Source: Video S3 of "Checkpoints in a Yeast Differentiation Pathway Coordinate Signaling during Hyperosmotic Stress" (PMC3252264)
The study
The authors expose Saccharomyces cerevisiae to mating pheromone (α factor), to hyperosmotic stress, or to both together, and test how the pheromone (Fus3 MAP kinase) and osmotic stress (Hog1 MAP kinase) pathways affect each other.

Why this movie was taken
It is one of three movies behind a count of cells with buds or with shmoos (mating projections) over time: α factor alone, α factor + 0.5 M KCl, and α factor + 0.75 M KCl. This is the 0.75 M KCl condition, with 100 µM α factor. MATa cells, briefly sonicated to disperse them, sit on a slide coated with synthetic dextrose medium in 2% agar that contains the pheromone and salt. The exact strain is not named for this movie. Single panel, grey-scale differential interference contrast (DIC), 60× objective; no fluorescent marker is shown. One image every 15 min; the printed clock runs from 15 to 300 min. No scale bar is given.

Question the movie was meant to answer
What happens to cell shape and budding over five hours when cells meet pheromone and 0.75 M KCl at the same time?

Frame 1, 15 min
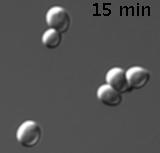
These are haploid MATa yeast facing two signals that demand different things. α factor binds the receptor Ste2, freeing Gβγ, which recruits the Ste5 scaffold and drives the Ste11-Ste7-Fus3 kinase cascade. Through Far1, the cell then arrests in G1 and directs Cdc42, actin and secretion to one site, where the wall extends into a shmoo. High salt draws water out and lowers turgor. The Sln1 and Sho1 branches activate Pbs2 and Hog1, which promote glycerol synthesis and retention and temporarily delay the cell cycle. The Sho1 branch also uses Ste11, so the pathways share a kinase yet must keep their outputs apart. The experiment asks which programme, budding or mating projection, prevails and when.

At 15 min neither programme shows a new outgrowth: all six visible cell bodies are round to oval, with smooth outlines and no pointed projection. One large cell carries a smaller round partner, either a large bud or a daughter not yet separated; three bodies touch in a cluster, and one cell sits alone. DIC cannot show whether septa are complete, nor kinase activity. Hog1 is probably active and the cells somewhat shrunken, with polarized growth stalled, but with no pre-stress frame the movie cannot confirm this.

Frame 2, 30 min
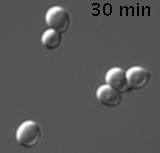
The cells are still holding their shape: over these 15 minutes no bud or mating projection emerges, and all six bodies keep essentially the same outline and size. The smaller partner of the large cell has not visibly enlarged, so if it is a bud, its growth is paused or already finished. This stillness does not yet show that salt is blocking the pheromone response, because in other work shmoos usually need an hour or more to become visible even without salt.

Inside the lowest cell of the cluster, a rounded compartment stands out a little more clearly, probably the vacuole. Vacuoles do give up water and change shape under hyperosmotic stress, but a slight focus shift could produce the same difference. Underneath, the cells are probably accumulating glycerol through Hog1 to rebuild the turgor that wall expansion needs; the steady outlines fit this but give no measure of recovery.

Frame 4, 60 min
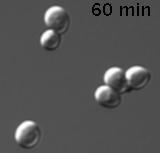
The cells appear to be regaining volume before committing to a new shape. All six bodies remain round to oval, without a new bud or mating tip, but most have widened slightly and gradually between 30 and 60 min, by roughly 5% in diameter. Focus may contribute to such a small change. It fits Hog1-driven glycerol accumulation drawing water back in, probably along with ordinary wall growth spread over the surface; outlines cannot separate these.

The smaller partner of the large cell enlarges only about as much as its neighbours. An actively growing bud would normally take most of the pair's growth, so this suggests a finished bud or separate daughter, or a bud whose polarized growth is still restrained.

In the lowest cluster cell, the interior boundary is broader and sharper from 45 min, possibly a vacuole refilling. Fus3 signalling could already be active without a visible tip, so the missing shmoos at one hour do not yet distinguish delay from block.

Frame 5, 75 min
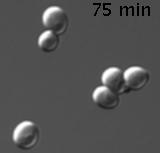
The cells still have not turned growth into a visible bud or mating tip: at 75 min all six remain smooth and round to oval. The isolated cell is only 2–3% wider than at 60 min, so any growth is slow and still spread over the surface. The smaller partner of the large cell again gains no clear size on its neighbours, making an actively growing bud less likely.

Interior contrast shifts in opposite ways. The boundary in the lowest cluster cell softens, while one in the isolated cell becomes clearer. These are probably vacuoles moving or reshaping, or passing through focus, which weakens my earlier suggestion of progressive vacuole refilling.

Underneath, Hog1-driven adaptation may still be delaying the pheromone response, or Fus3 may already be active and holding cells in G1 while Cdc42 has yet to build a tip. Smooth outlines fit both. In the study's α-factor-alone movie, cells are already drawn into cones by 60 min and carry clear tips by 75 min. Polarized growth under 0.75 M KCl is therefore already late, though one small field per condition cannot say by which mechanism.

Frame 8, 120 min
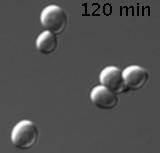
The cells are still growing without committing to a tip. The isolated cell keeps enlarging evenly, reaching about 18% more outline area than at 15 min with no change in its proportions, which fits continued turgor recovery and wall growth spread over the whole surface.

Only the smaller partner of the large cell changes shape: it lengthens after 75 min and by 105–120 min is pear-shaped, tapering toward the junction with its neighbour. At pheromone levels far above receptor affinity, the marks left by the last division can direct the shmoo [PMC4831791], so an early mating tip there is possible. Pivoting or loosening of a mother–daughter contact would also expose a tapered end, and a taper confined to the contact does not show polarized growth.

The other five bodies remain broadly round to oval, with no definite new bud. That fits G1 arrest, but a salt-delayed cycle would look the same. In the α-factor-alone movie several cells already carry well-formed shmoos at two hours, and with 0.5 M KCl one cell has a blunt cone while another has grown a bud. The cells at 0.75 M are thus later than both, consistent with salt delaying polarized growth.

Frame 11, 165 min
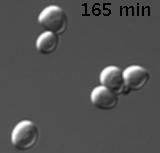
The large cell of the pair is now directing wall growth to one side, and the mating programme is probably gaining ground there. Evenly round at 120 min, its flank beside the junction with its partner begins to bulge at 135–150 min and forms a broad, blunt shoulder by 165 min, about a tenth of a cell diameter beyond the old outline. A broad base that merges with the cell body, with no neck, fits an early shmoo better than a bud. Cdc42 is probably focusing actin and secretion there, after Hog1-driven adaptation restored enough turgor. The start comes roughly 75–90 min later than in the α-factor-alone movie, where cells are conical by 60 min.

The smaller partner becomes rounder again at the end facing its neighbour, so its earlier taper was probably a shifting contact rather than a polarity site.

Between the middle and outermost cluster cells, a small rounded outgrowth becomes distinct by 150 min and pushes outward slightly by 165 min. It could be a bud or a projection, and its parent is unclear. The outermost cell keeps the lemon shape it has had since the start, and the isolated and lowest cluster cells remain smooth ovals, so the response is not synchronous.

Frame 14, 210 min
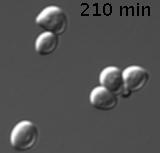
The large cell of the pair has now committed to the mating programme: its broad shoulder narrows step by step through 180 and 195 min into a pointed, wide-based, neckless tip by 210 min, the first convincing shmoo here. The rest of the cell barely enlarges, so wall growth is being concentrated at one patch. Cdc42 is probably holding a stable pole there, with actin cables bringing secretory vesicles to it.

Its smaller partner begins to follow: from about 195 min its free end, away from the junction, extends by several percent of a cell diameter while its other sides hold still. This is probably the start of polarized growth, though still faint.

The outgrowth between the middle and outermost cluster cells also extends steadily, by roughly a tenth of a cell diameter. Its rounded end and apparently narrow stalk suggest a small bud more than a shmoo, although its base is hidden. If it is a bud, its parent passed Start despite α factor, perhaps because osmotic stress weakened or delayed Fus3–Far1 arrest. The 0.5 M KCl movie shows that this can happen: there an unbudded cell puts out a necked bud at about 75 min.

The outermost cluster cell keeps its lemon shape, and the lowest and isolated cells stay largely smooth, so neighbours under the same conditions respond differently.

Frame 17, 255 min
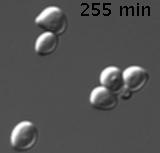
The large cell of the pair is holding its polarity site: its shmoo tip advances only slightly between 210 and 255 min, but the flanks straighten into a sharper cone. Secretion is probably still focused there, with slow extension. Turgor, wall remodelling or residual osmotic signalling could each limit the rate.

Two more cells are now growing to one side. The smaller partner keeps extending its free end into a modest taper, clearest at 255 min and probably a young mating projection. In the cluster, the lowest cell pushes out its free lower flank by about 5% of a cell diameter while its underside stays put, turning a smooth oval into a blunt corner. Both are weaker than the large cell's tip, and a slight tilt could contribute.

The outgrowth in the cluster keeps advancing, by about 7% of a cell diameter, more slowly than before, and its end becomes fuller. A faint tapering bridge now appears to join it to the middle cell, while its stalk leads back to the contact with the outermost cell, so the parent and the choice between bud and narrow projection stay open. The middle cell's interior boundary sharpens, probably a vacuole reshaping or entering focus.

The isolated cell has only become a longer oval, so even after four hours not every cell has clearly polarized.

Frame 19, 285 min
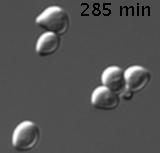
The pair is still investing wall growth at its mating sites. The large cell's shmoo reaches slightly farther relative to its body, and its upper flank turns from straight to faintly concave by 285 min, so the tip is narrowing as it extends. That fits a stable Cdc42 pole focusing secretion on a small patch. Its partner keeps and sharpens the taper at its free end, becoming teardrop-shaped, which makes tilt a weaker explanation and a second, later shmoo more likely.

The lowest cluster cell keeps building at the corner it began earlier, and its outline is now lopsided, with a nearly flat underside running into a blunt point. This is probably a third site of polarized growth, without a defined tip yet.

The cluster's outgrowth still lengthens, but only by about 3% of a cell diameter, so growth has slowed rather than stopped. In the 0.5 M KCl movie a bud grows to nearly the size of its mother in about an hour, so a bud here would be strongly restrained; a slow, narrow projection remains possible. The outermost cell's lemon shape and the isolated cell's slightly narrower lower end are too subtle to call shmoos.

No further bud appears, consistent with sustained G1 arrest, though slow growth in salt could contribute. The overall picture is late, uneven polarization, well behind the α-factor-alone movie, where tips are clear by 75 min.

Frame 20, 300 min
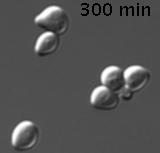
By five hours the pair is still building its mating projections, and no cell has completed a bud. The large cell's shmoo gains a little length beyond the slight drift shared by all cells, and its upper flank is more concave, so secretion is probably still focused on the pole it has held since about 150 min. Its partner's free end narrows slightly further, supporting a second, later shmoo. The lowest cluster cell holds its blunt corner, a probable third polarized site.

The cluster's outgrowth barely advances in these last 15 minutes and is still only about 0.4 of a cell diameter wide, leaving a restrained bud or a narrow projection unresolved. The lowest cell's interior boundary sharpens again, probably its vacuole moving or passing through focus. The isolated cell remains a tapered oval.

Over the movie, these cells enlarged smoothly for about two hours, then polarized slowly and unevenly. With α factor alone, shmoos form by 60–75 min, so 0.75 M KCl is associated with a delay of well over an hour. Elsewhere, severe osmotic stress only slightly delays and modestly weakens mating-pathway output [PMC8533825], so slow recovery of volume and turgor probably adds to any effect of Hog1 on Fus3 signalling. Six cells without kinase reporters cannot separate these.

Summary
MATa yeast facing pheromone and salt must reconcile two MAP kinase programmes. Fus3 normally drives G1 arrest through Far1 and supports polarized growth, while Hog1 restores turgor through glycerol and temporarily holds back the cell cycle. From 15 to 120 min, the six cells made no convincing projection. They enlarged smoothly instead: the isolated cell gained about 18% in outline area by 120 min and then grew little. That is consistent with turgor recovery, though ordinary growth or focus could contribute.

From 135–150 min, the large cell of the pair built a broad shoulder on one flank, which became a pointed shmoo by 210 min and narrowed through 300 min, so one polarity site was probably maintained. Its smaller partner began to extend its free end at about 195–210 min, probably a second shmoo, and the lowest cluster cell was drawn into a blunt corner by 255–300 min, a probable third site. A small rounded outgrowth in the cluster became distinct by 150 min and kept advancing with slowing speed to 300 min. The isolated cell only grew longer, and the outermost cell kept its original lemon shape. Adaptation to salt probably delayed the mating programme, but kinase activity was not imaged.

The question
Under both signals, cells keep smooth shapes for about two hours, then polarize late and unevenly. One clear shmoo appears (shoulder at 165 min, pointed at 210, sharper at 255 and 300), and two weaker polarized cells follow. No cell goes through a clear budding cycle, but the cluster's outgrowth may be a bud, so budding cannot be scored as zero.

The comparison movies support a graded effect. With α factor alone, cells are conical by 60 min and tipped by 75; small buds already present at 15 min finish growing. With 0.5 M KCl, one unbudded cell makes a new bud at about 75 min that is nearly full-sized by 135–150 min, and a shmoo cone appears in another at about 120 min. At 0.75 M the first shoulder comes at 135–150 min and any bud grows far more slowly. The movies cannot show which kinase is responsible. Elsewhere, NaCl lowers peak Fus3 phosphorylation and slows its first rise without preventing it [PMC4300490], and cells in 0.8 M NaCl regain only about a tenth of their lost volume in 45 min [PMC3835318], so signalling and mechanics could both contribute. Six cells are too few for population fractions.

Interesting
1. The cluster's outgrowth could be a bud from a cell that passed Start despite α factor, as happens in the 0.5 M movie. A dark spot lies there from 15 min, but until about 105–150 min it looks like the shadowed edges of two touching cells, so whether it predates the treatment is unknown. Confidence is low, because its base is hidden and a narrow projection is possible. Septin and Whi5 reporters with z-stacks would test this.

2. The touching pair polarizes about 50–60 min apart, large cell first. Size, cell age or unequal osmotic recovery could set the timing. The order is fairly certain, the cause unknown. Tracking many mother–daughter pairs with Hog1 localization, a Fus3 activity reporter and volume measurements would separate these.

3. The clear shmoo, its partner's taper, the lowest cell's corner and the isolated cell's weak taper all lean roughly toward the same side, whereas tips in the α-factor-alone movie point several ways. This could reflect a local pheromone gradient, perhaps shaped by Bar1 if the strain makes it, or chance or DIC shading. Confidence is low. Rotating the slide, measuring many tip angles and using *bar1Δ* cells would test it.

